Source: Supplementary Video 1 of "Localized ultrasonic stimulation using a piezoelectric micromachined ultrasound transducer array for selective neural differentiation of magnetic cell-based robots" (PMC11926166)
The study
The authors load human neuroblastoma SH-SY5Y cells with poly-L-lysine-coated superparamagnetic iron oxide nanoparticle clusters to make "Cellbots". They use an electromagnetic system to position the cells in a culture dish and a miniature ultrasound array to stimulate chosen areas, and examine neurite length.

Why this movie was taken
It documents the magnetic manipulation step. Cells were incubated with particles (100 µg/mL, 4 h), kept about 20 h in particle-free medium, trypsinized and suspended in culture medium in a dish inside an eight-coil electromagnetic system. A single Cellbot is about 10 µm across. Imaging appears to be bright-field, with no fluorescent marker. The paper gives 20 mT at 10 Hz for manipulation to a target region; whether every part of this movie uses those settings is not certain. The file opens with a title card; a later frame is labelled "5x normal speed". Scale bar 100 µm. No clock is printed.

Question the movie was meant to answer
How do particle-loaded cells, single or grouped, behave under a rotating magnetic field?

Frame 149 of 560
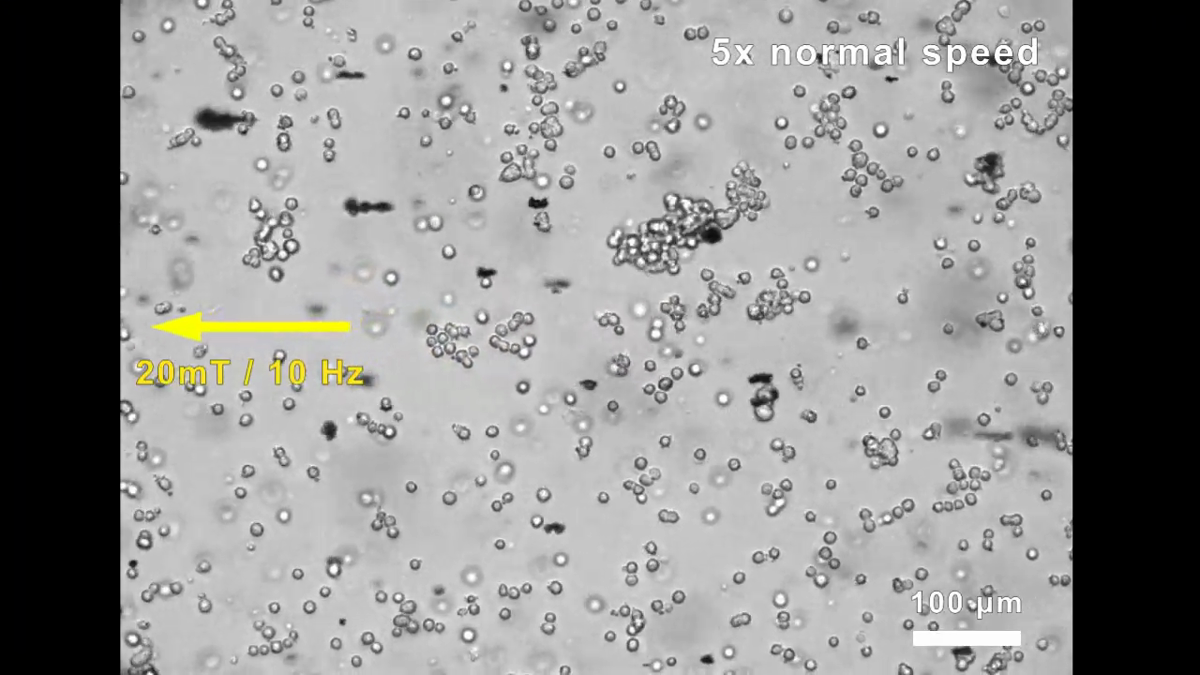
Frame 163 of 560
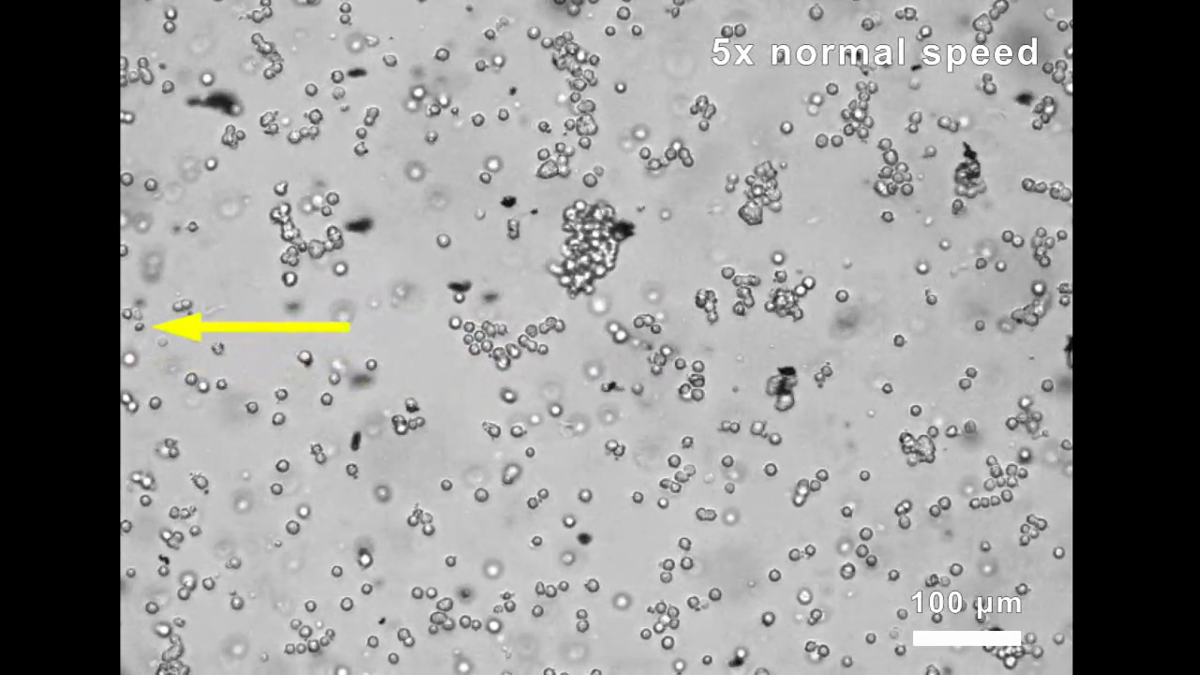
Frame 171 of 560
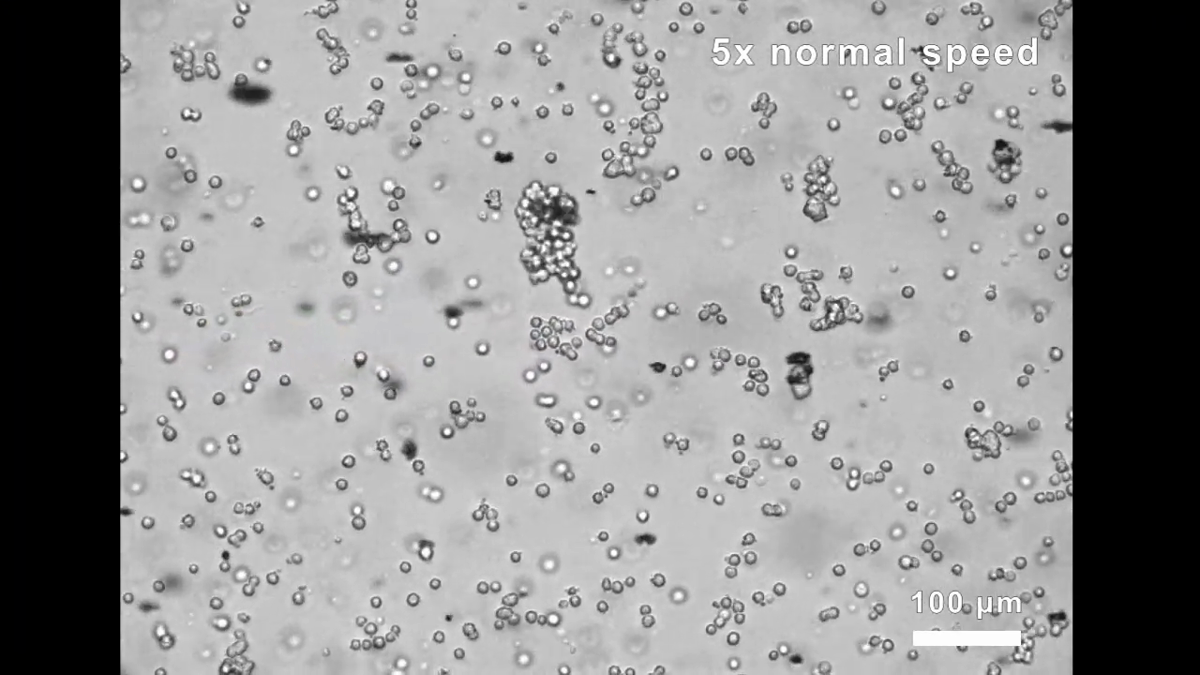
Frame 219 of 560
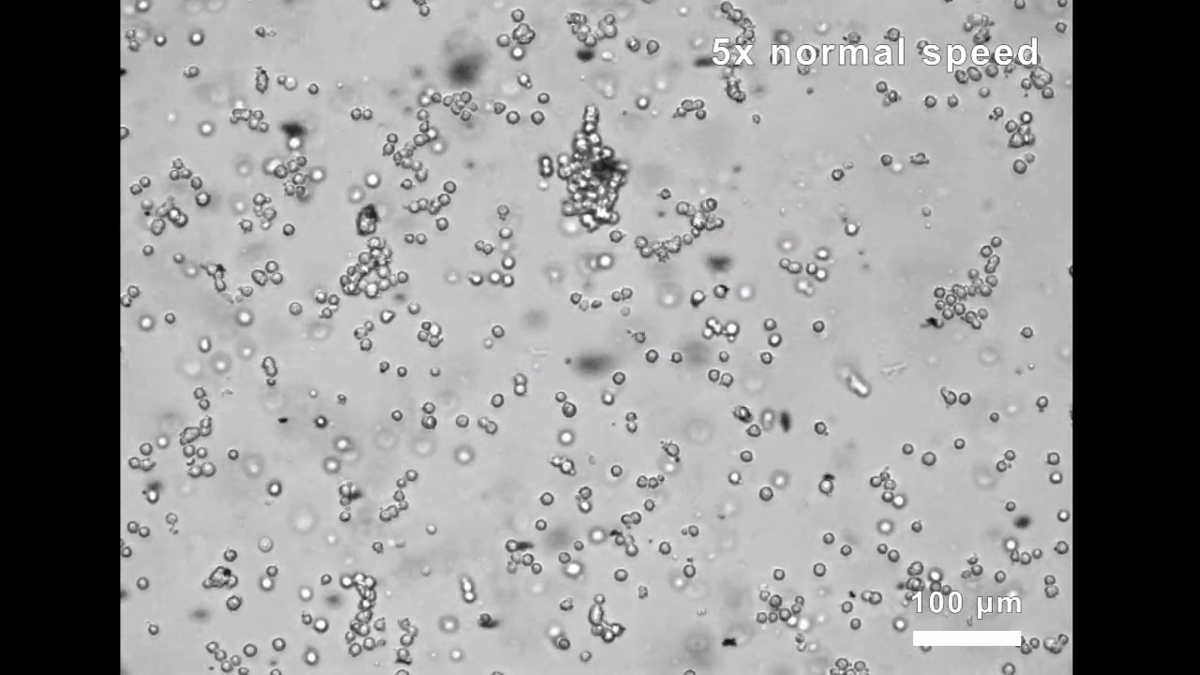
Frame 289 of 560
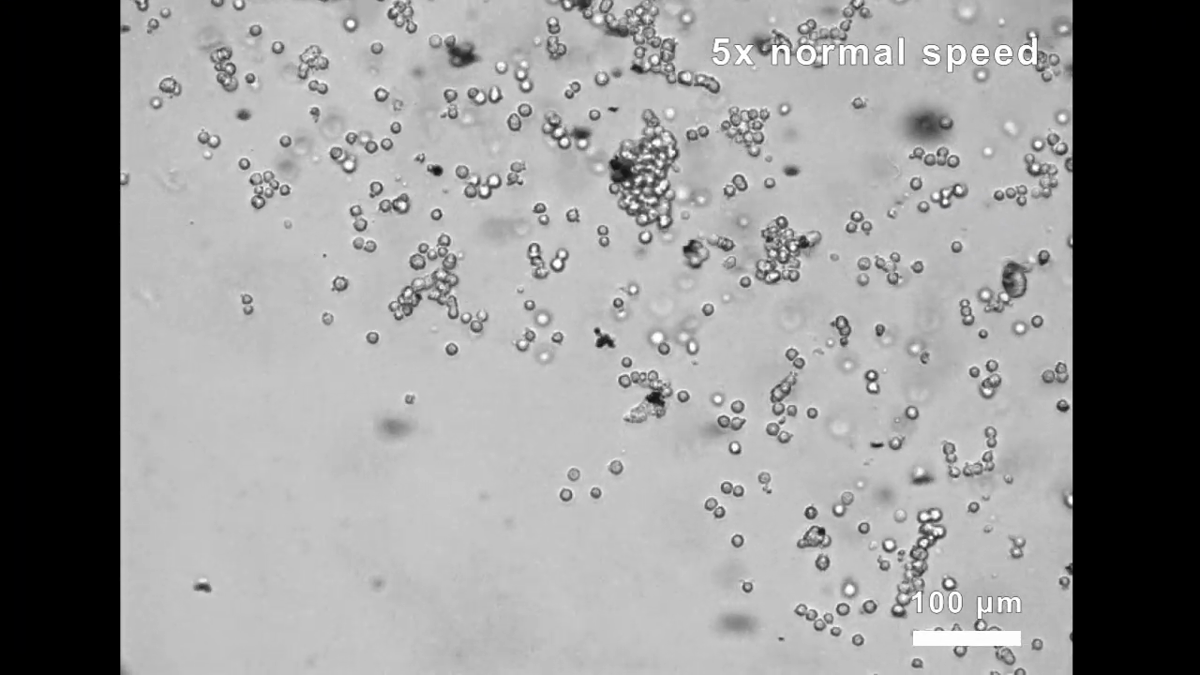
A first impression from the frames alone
Clumps become spindles lying across the path, at right angles to the free iron rods and unlike a simple magnetic wheel. Seen: the big clump starts as a loose, irregular raft (77-129). From about 163 it is mostly elongated across its travel direction, and this holds to 559. The smaller iron-bearing clump (447-559) and the one entering at 543-559 are also longer across the path. Free iron rods repeatedly stretch along the travel axis. Established: dipoles driven by a field rotating in one plane attract on average within that plane and repel along the rotation axis, so magnetic forces alone favour chains or discs in the plane. Inference: the cell bodies take the other shape, an axle along the rotation axis. Cell-cell adhesion, rolling-driven compaction or shedding of off-axis cells probably selects it. That would make clump shape a product of tissue-like cohesion and rolling, not of magnetic assembly. The notes mention the roller shape but not its conflict with magnetic expectation or its recurrence in several clumps.

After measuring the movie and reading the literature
Some rolling cell clumps turn like axles
In one movie, four of five tracked cell-and-iron bodies driven by a rotating magnetic field lay lengthwise across their path like an axle, while free iron pieces stretched along it and the fifth body tumbled end over end.

The claim cannot be tested where it matters most: one movie, one direction of rolling, no change of adhesion, no side view. What follows separates what is seen from its cause.

Neuroblastoma cells with iron particles were rolled across a dish by a rotating field. Of five cell-and-iron bodies tracked individually, four lay across their path and one did not. The big clump began as a nearly round raft leaning towards the path. It folded, tumbled and lost cells for about 65 frames, lay along the path at 157-159, then swung across. After frame 350 it was across in every frame, about 130 by 55 um. A second clump, first along the path, turned across about four frames after the field began. Two later clumps were already elongated across when first tracked, so becoming an axle was watched in two of four.

The fifth body, two-lobed and iron-bearing, tumbled end over end, along the path in 54 of 54 elongated frames. A wider census gives only a weak excess: after frame 170, without the big clump, 16 of 32 detections were across, 10 along and 6 neither. Some groups across had no obvious iron. The spindle is therefore common among larger clumps here, not a law for all.

Free iron turned along travel during the field, as magnetism predicts, although a small late sample pointed the other way and may be contaminated. So the first reader's conflict with magnetics is not supported: the strongly magnetic component behaves as expected, and the cell mass takes the other axis.

Evidence that the bodies turn about their length is good for the late small clump, whose width cycles at constant length. For the big clump it is clear in two windows, marginal in one, and fails in another and in its width.

The best account is that iron acts as a motor in a passive, sticky cell mass, with cells at the poles kept and outlying ones lost. Loss of side groups and attachment at a pole are seen; that they cause the shape is inferred. Simple swinging of elongated bodies and growth at the ends remain serious rivals.

The paper describes rolling and clustering; Fig. 7b shows the elongated clump across its arrow, uncommented in what I read. Graphical abstract and Fig. 5 are schematic on this point. Magnetic microwheels, the nearest paper opened, form wheels in the rotation plane. What remains new is modest: an axle-like cell clump beside in-plane iron, in a few clumps of one movie.

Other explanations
1. Rigid swing of an already elongated body to the rotation axis (25%). For: second clump turns in about 4 frames; big clump swings at 159-163. Against: big clump began at AR 1.24 and changed shape and membership.
2. Accretion at the ends of a wide roller (15% as main cause). For: length 98 to 141 px between 160-170 and 350-400, end attachments. Against: the second clump turns across at once.
3. Magnetic assembly of loaded cells along the rotation axis (5%). For: groups without obvious iron also lie across in a check, and loaded cells may carry unseen iron. Against: established dipole physics and the free-iron orientation.
4. Chance or selection of a few clumps (5%). For: only 16 of 32 census detections across. Against: near-constant orientation of four tracked clumps, and two seen turning.
5. Projection or segmentation artefact (<2%): visible by eye over hundreds of frames.
The claimed conflict with magnetic expectation is not supported: free iron, the strongly magnetic part, lies as expected. Tissue-like cohesion as the cause is untested.

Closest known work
Nearest paper opened: PMC4725760 (passages), colloidal microwheels. Same: rotating field, surface rolling, spin about the field axis. Different: magnetic beads form wheels in the rotation plane. What is left as new: cell-bearing clumps with the long axis along the rotation axis, beside iron pieces in the plane.
PMC9081439 (opened, passages): vertical wheel-like nanoparticle swarms; no cells, not axles.
PMC9321327 (opened, passages): two-lobed magnetic snowman rolling; passages read do not address preferred axis.
PMC7615227 (opened, passages): particle-loaded stem cells in rotating fields; swarm dispersion, not clump shape.
PMC12407311 (abstract only): magnetic cluster rotating inside a rolling oil droplet.
Vorticity-aligned 'log-rolling' flocs are a recalled lead; one search found no paper.

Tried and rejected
First population script converted the angle twice (all cos2theta = 1.00) and was discarded, then corrected. Its 'mixed' class was too small: -0.05 (n=2) and -0.17 (n=5), neither supporting the claim. The wider census gave only a weak excess across, with imperfect separation of iron from dark cell rims. Second-clump tracking failed and was replaced by frame seeds. The neighbour tracker seemed to jump and is unused; left-behind neighbours were judged by eye. Several rotation tests failed (listed above). Frequency in Hz cannot be derived.

